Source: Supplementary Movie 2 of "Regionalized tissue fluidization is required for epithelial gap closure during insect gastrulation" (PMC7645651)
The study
The authors film living Tribolium embryos to study how the serosa, an extraembryonic epithelium whose cells do not divide in this period, behaves on the ellipsoidal egg during gastrulation. They use light-sheet and confocal imaging, cell segmentation, laser cuts and gene knock-down.

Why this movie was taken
It is part of the basic description of the serosa in a transgenic EFA-nGFP embryo, with no treatment stated. Nuclear GFP is expressed ubiquitously and marks nuclei (grey). Multi-view light-sheet volumes were fused and the egg surface unwrapped by cylindrical projection into one flat map: anterior left, dorsal top, ventral bottom. Shapes and sizes are distorted towards the map edges. A coloured overlay, whose colour changes over the movie, marks tissue the authors assigned to the serosa; it is not a fluorescent signal. The clock is hh:mm, 00:00 to 09:15; 38 frames, so about 15 min apart. In the paper, time zero is the last (12th) round of synchronous nuclear divisions. No scale bar.

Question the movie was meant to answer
How much of the egg surface does the serosa occupy, where, and does this change with time?

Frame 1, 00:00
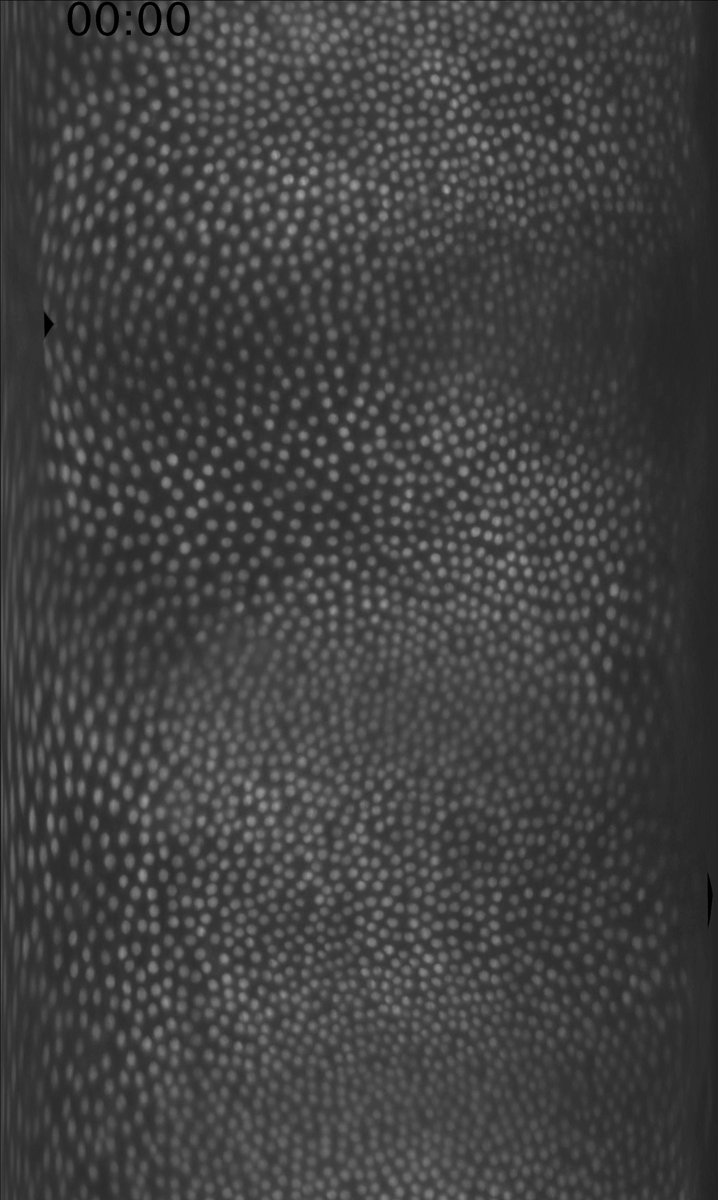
The blastoderm is still a single sheet of nuclei, marked by nuclear GFP, over the whole mapped egg surface, but its future serosa and germ rudiment already differ. Dorsal nuclei are somewhat larger and about a quarter more widely spaced than lateral nuclei at the same position along the egg, so map stretching is unlikely to explain it. An oblique anterior-lateral border already separates open, dark-backed spacing from denser, hazier tissue, although the authors assign no serosa yet. Almost all nuclei look interphase. Just inside that border a few cells have GFP spread through the cytoplasm, probably the first rudiment cells entering mitosis. Since the clock starts at the twelfth and last synchronous division, these differences probably arise very soon after it.

From other work, cellularisation is followed by a thirteenth division confined to the germ rudiment, while serosal cells stop dividing and become polyploid and flat under the control of zerknüllt-1 (PMC11274815). The rudiment forms the embryo proper and amnion, and condenses and folds inward. The serosa eventually encloses the embryo and later helps protect it from drying and infection.

The movie will test how much surface the serosa takes and where. Without division, any gain in area must come from its cells spreading or from further recruitment, with rearrangement affecting mainly its shape.

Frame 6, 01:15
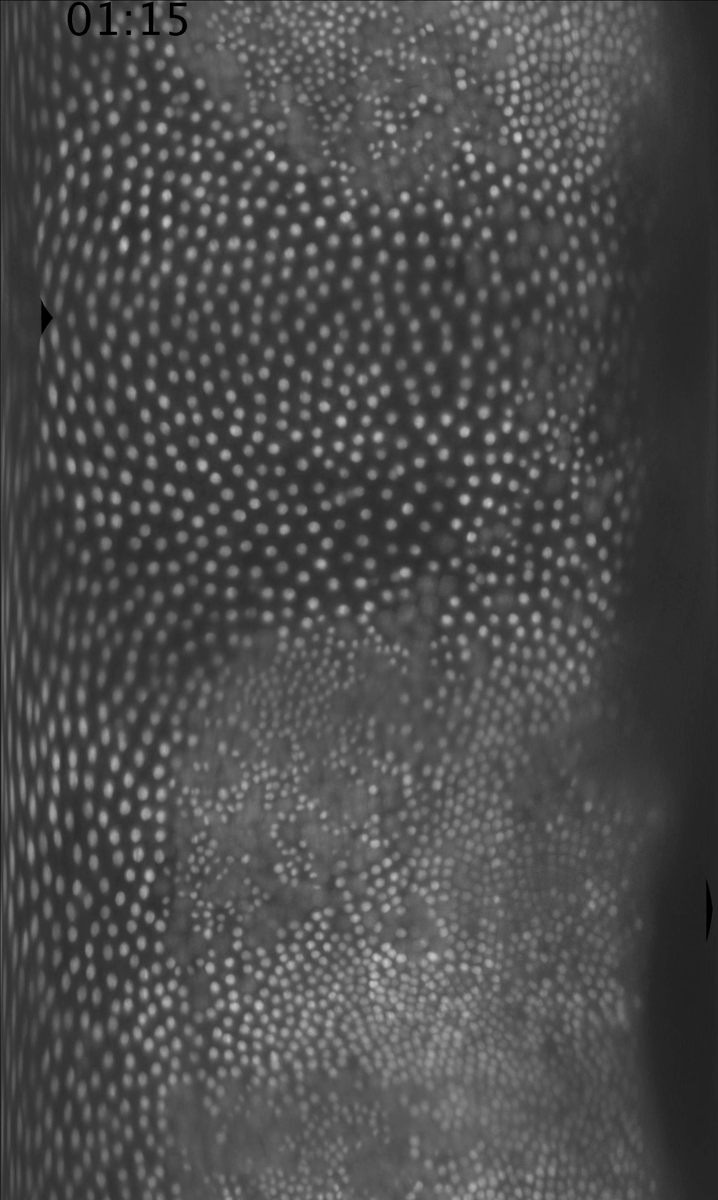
The blastoderm has separated into two populations with different cell-cycle behaviour. The authors' only serosal assignment so far, at 00:45, covers the anterior cap and a dorsal lobe reaching well toward the posterior, nearly two-fifths of the distorted map. Serosal nuclei stay single, well spaced and apparently interphase, as expected for cells that have left division.

The germ rudiment divides asynchronously. Anterior-lateral patches turn hazy by 00:30 and fill with small, crowded nuclei by 01:00–01:15. Probably GFP leaks into the cytoplasm when nuclear envelopes break down in mitosis, then re-enters the smaller daughter nuclei. Hazy cells later appear in posterior-dorsal tissue too. These divisions sharpen the border but need not enlarge the rudiment.

Dorsal serosal nuclei also become about 15% more widely spaced and slightly larger, suggesting early flattening and spreading, though one outline cannot establish serosal growth. Meanwhile tissue recedes from the posterior map edge, probably the retraction of the blastoderm from the eggshell at the posterior pole known from other recordings (PMC13569860).

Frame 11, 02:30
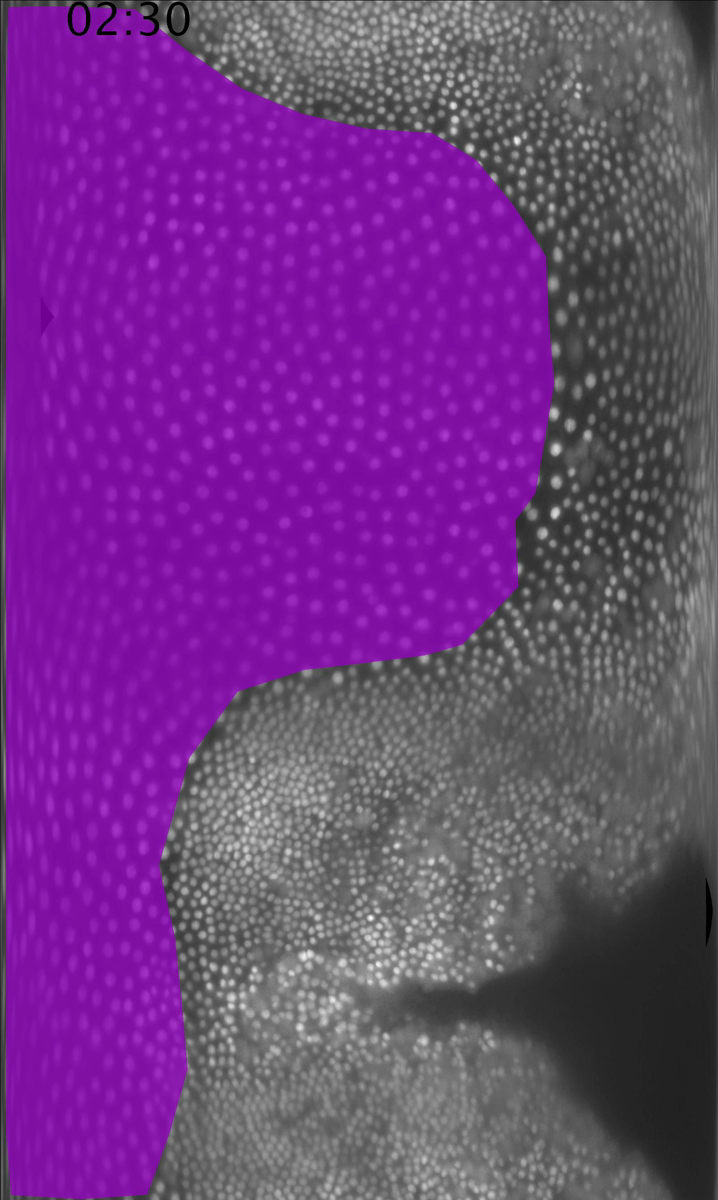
Gastrulation is starting at the posterior-ventral side of the embryo. Germ-rudiment tissue drops out of the surface layer there, first as a shallow notch from about 01:30 and by 02:30 as a wide gap with a groove running forward along the ventral midline. In Tribolium, apical constriction at the posterior pole makes such a pit and mesoderm internalises ventrally soon after (PMC6794076); nuclei alone cannot show the constriction. The groove forms within a ventral strip, probably presumptive mesoderm, whose nuclei look large at 01:30–02:00 because they have not yet divided while their lateral neighbours have. Haze and smaller nuclei then spread through the strip from 02:00 to 02:30, so it probably divides last, as it starts to fold.

On the dorsal side, nuclei come to fill the posterior map edge, so the earlier withdrawal from the eggshell was partly temporary. Ventral tissue may be drawing dorsal tissue over the pole, or the gap there simply closed.

The serosa gains modestly, to somewhat under half the distorted map. Its dorsal lobe advances posteriorly until 02:15, while the anterior-ventral border hardly moves. The pullback at 02:30 leaves large, spaced nuclei just outside the outline, so it probably reflects reassignment rather than retraction. Meanwhile the anterior-lateral rudiment, hazy at 01:15, has become densely packed with small interphase nuclei.

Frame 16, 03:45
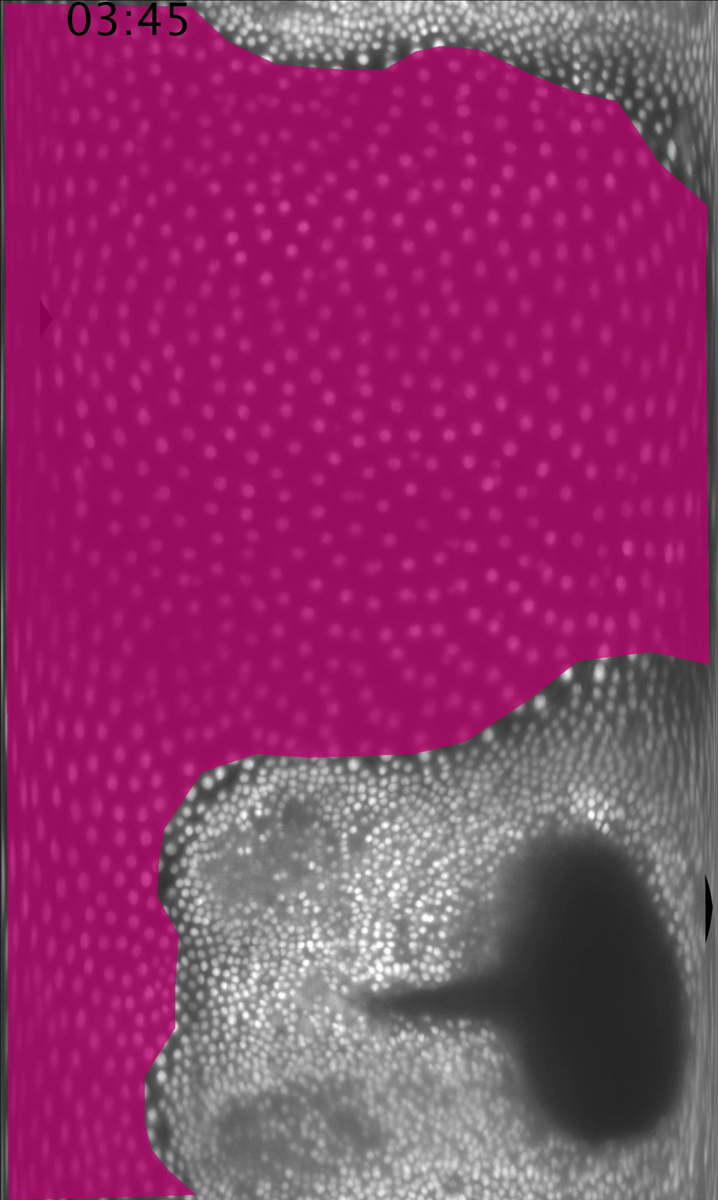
The serosa sweeps over the dorsal side to the posterior pole, growing from under half to roughly two-thirds of the distorted map. Its dorsal edge reaches the posterior map edge by 03:30, and its lateral edges shift ventrally, while the anterior-ventral border barely moves. Dorsal serosal nuclei stay single but become more widely spaced, so cell spreading probably supplies much of the gain.

Rudiment tissue ahead of this edge leaves the dorsal surface. It darkens at 03:00–03:15, probably dipping below the mapped layer, as the ventral cavity gains a continuous posterior rim. This supports the earlier idea that dorsal tissue is drawn over the pole. The rim is probably the posterior amniotic fold, known from other work to carry the serosa over the embryo. Pulling by the rudiment and active serosal spreading remain indistinguishable here.

The ventral groove persists. Paired anterior-lateral patches, probably head lobes, turn hazy one after the other, suggesting renewed mitosis or local sinking.

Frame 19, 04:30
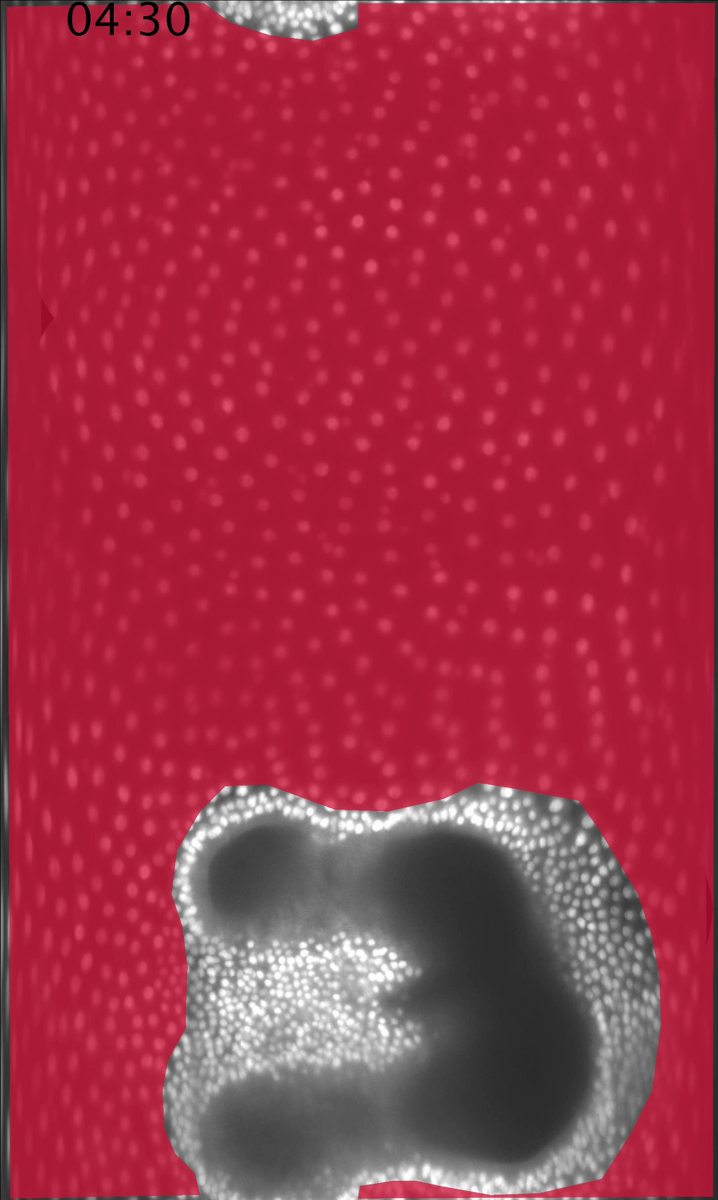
The serosa has passed over the posterior pole onto the ventral side, so it now rings the embryo on all sides. Serosal nuclei wrap round the posterior map edge from about 04:15 and line it completely by 04:30, raising the serosal share from about two-thirds to nearly four-fifths of the distorted map. Posterior and lateral edges move most while the anterior border shifts only slightly. Serosal nuclei remain single and widely spaced, again favouring spreading over division.

The head lobes sink inward: their hazy patches become dark hollows at 04:15–04:30, so sinking now explains them better than mitosis. Flanking tissue also leaves the surface, isolating a ventral plate of bright nuclei. The posterior rim moves forward, and its nuclei, much smaller and closer together than serosal ones, probably belong to the inner wall of the fold. That wall was long called amnion, but lineage tracking shows most of its cells become dorsal ectoderm and only a few true amnion (PMC6047830).

The remaining opening resembles the "serosal window" known from other work. An actin cable along the serosal border is described there (PMC6794076) and could help close it, but nuclei cannot show it or its tension.

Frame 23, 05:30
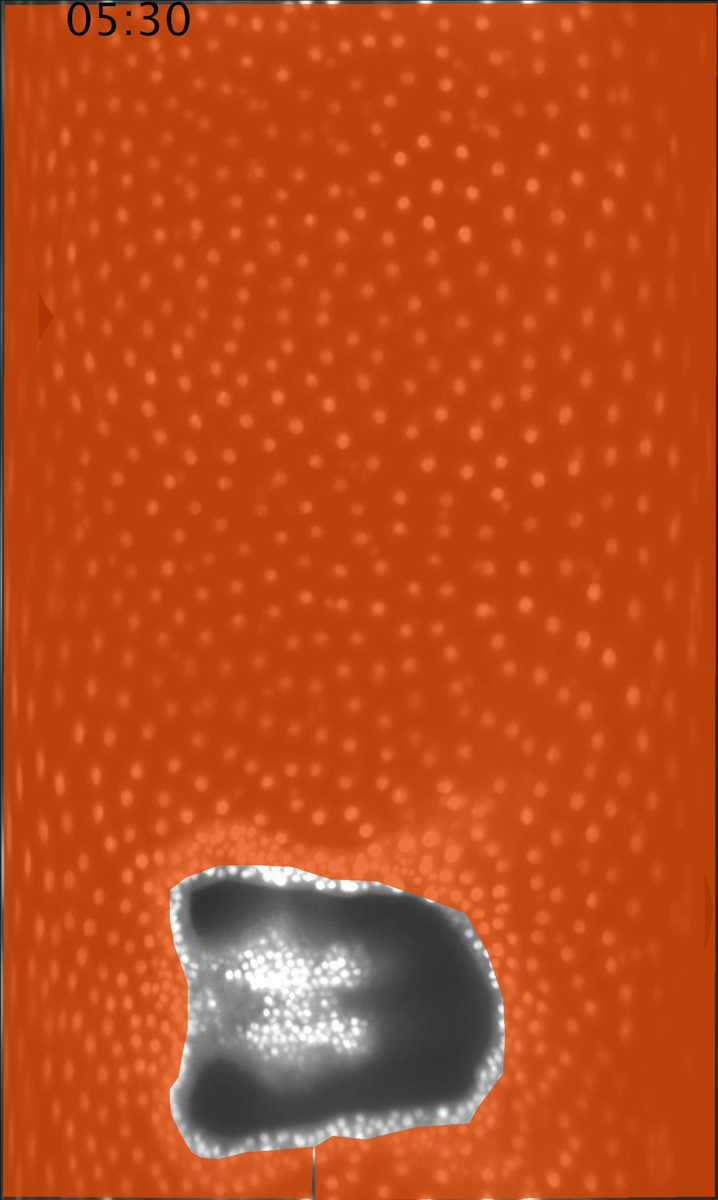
The serosa is closing the window over the embryo, and its share of the distorted map rises from nearly four-fifths to about nine-tenths. The posterior rim advances furthest, the lateral edges converge, and the anterior border stays almost fixed, so closure remains directional. A recognisable group of single dorsal serosal nuclei shifts posteriorly without dividing, while dorsal spacing still widens by roughly a tenth, consistent with cells flowing toward the pole and still spreading.

The band of smaller nuclei at the posterior rim thins to about one row, probably because the inner wall of the fold, amnion and prospective dorsal ectoderm, rolls inward beneath the advancing serosa. Small, crowded nuclei now lie inside the lateral outline, so part of the last gain at 05:30 may be reassignment, or deeper tissue seen through the serosa; in the study's depth-coded nuclear movie such nuclei do lie deeper.

Serosal nuclei near the window are closer together than dorsal ones, so spreading is uneven. A shrinking edge must lose or narrow its cells. Other work describes an actin cable at this edge (PMC6794076), though nuclei cannot show it pulling.

The visible ventral plate narrows to two bright strips beside the midline, probably as surrounding tissue sinks.

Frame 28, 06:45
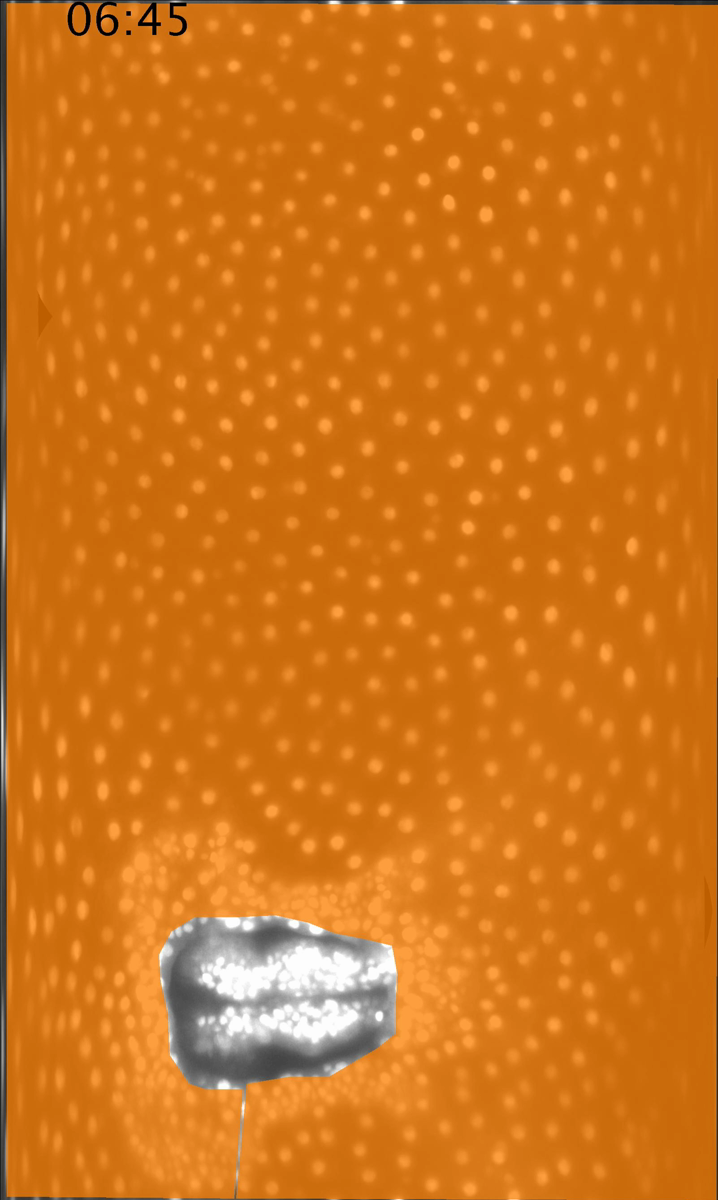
The serosa keeps closing its window, and its share of the distorted map rises from about nine-tenths to roughly 96%. The posterior rim does most of the travelling and the lateral edges converge on an almost fixed anterior border. A recognisable dorsal group keeps its single nuclei and neighbours, and dorsal spacing levels off from about 06:00, so the remaining gain needs little further spreading there. The seeming reopening at 06:30 is not biological: that outline repeats the 06:00 one and so leaves out serosal rim tissue, and the large step at 06:45 is mostly catching up.

Crowded small nuclei persist among large serosal nuclei beside the window. They are probably head lobes and other embryonic tissue, perhaps with amnion, seen through the serosa; depth-coded nuclei in another embryo of the study fit this.

Beneath the window, the bright strips lengthen posteriorly again and gain nuclei on either side of a sharper midline cleft. Germband, probably ectoderm flanking the mesodermal furrow, is extending or rising into the mapped layer. Nuclei alone cannot separate these, nor show tension at the rim.

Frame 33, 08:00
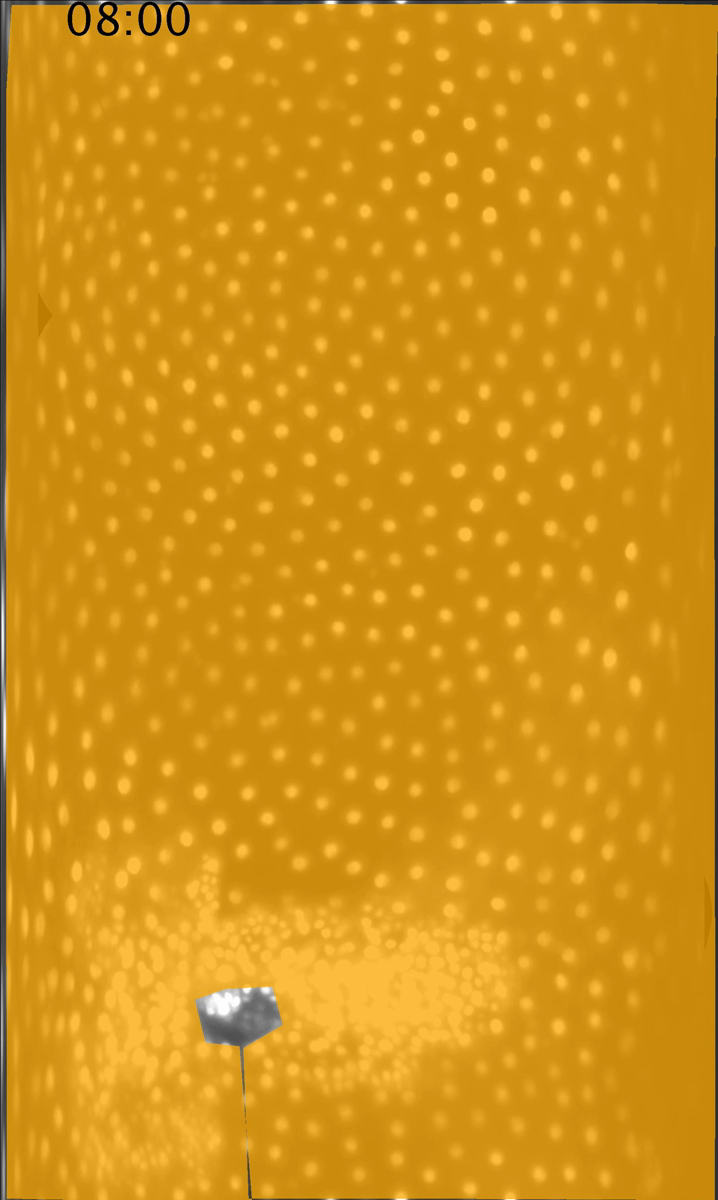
The serosa has almost sealed its window: the opening shrinks from about 4% of the distorted map to about half a percent. The posterior rim again travels furthest, the lateral edges converge, and the anterior border finally creeps backward, so the last gap lies over the anterior embryo, between the head lobes. The apparent pause at 07:15 only repeats the 07:00 outline, and the jump at 07:00 follows a coarse one, so neither shows pulsed closure.

A recognisable dorsal group of serosal nuclei now stays nearly still and keeps its spacing, while single nuclei nearer the window shift slightly toward it. Closure therefore seems to rely on local convergence rather than further dorsal spreading. A contracting rim that sheds cells would fit: in the study's LifeAct movie the window has a bright actin edge and tracked cells leave it, but this nuclear movie shows neither tension nor exit.

The germband's bright strips pass from view in the window as a dense band of small nuclei becomes clearer behind it, continuing further posteriorly. The embryo is thus being covered, not lost; these nuclei, probably with amnion, show through the thin serosa, so their inclusion is not serosal crowding or division.

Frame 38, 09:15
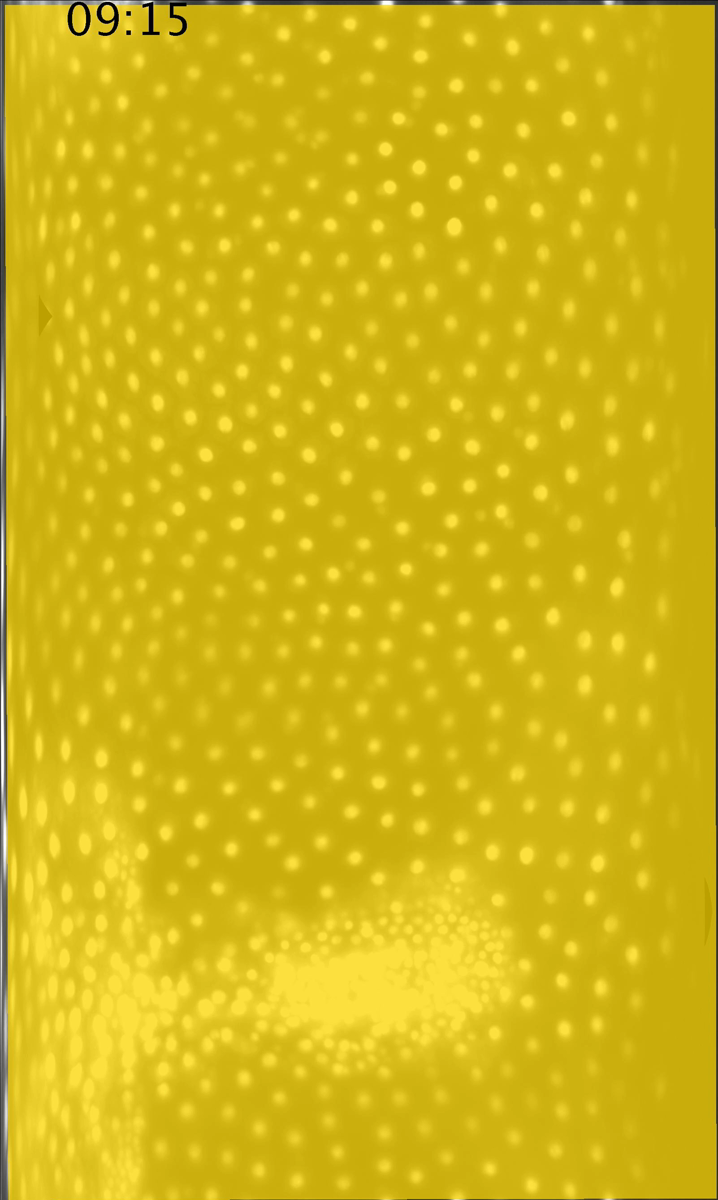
The serosa seals its window and now covers the whole mapped egg surface, up from nearly two-fifths at 00:45. The opening shrinks to a sliver between the head lobes by 08:30 and is gone there at 08:45. The tiny unassigned spot left at 08:45 lies farther back among normally spaced serosal nuclei, so it is probably an outlining error, not a second hole.

Serosal nuclei at the closure site stay crowded while dorsal ones remain single and widely spaced, so the serosa has not yet evened out. The dorsal group, nearly still before, drifts anteriorly by about 5% of the map length, beginning around 08:15, before the gap is sealed, and continuing after. Lateral-posterior nuclei move the other way, posteriorly, by a smaller amount. This opposed motion looks more like a turning or circulating movement of the serosa or whole egg contents than simple relaxation after fusion.

Under the serosa, the head lobes' posterior border moves forward by roughly a tenth of the map, further than the serosa above it, while the dense trunk band's posterior end stays put, probably germband extension or reshaping. Sealing presumably separates serosa from amnion, as known from other work (PMC11274815), but nuclei cannot show that fusion.

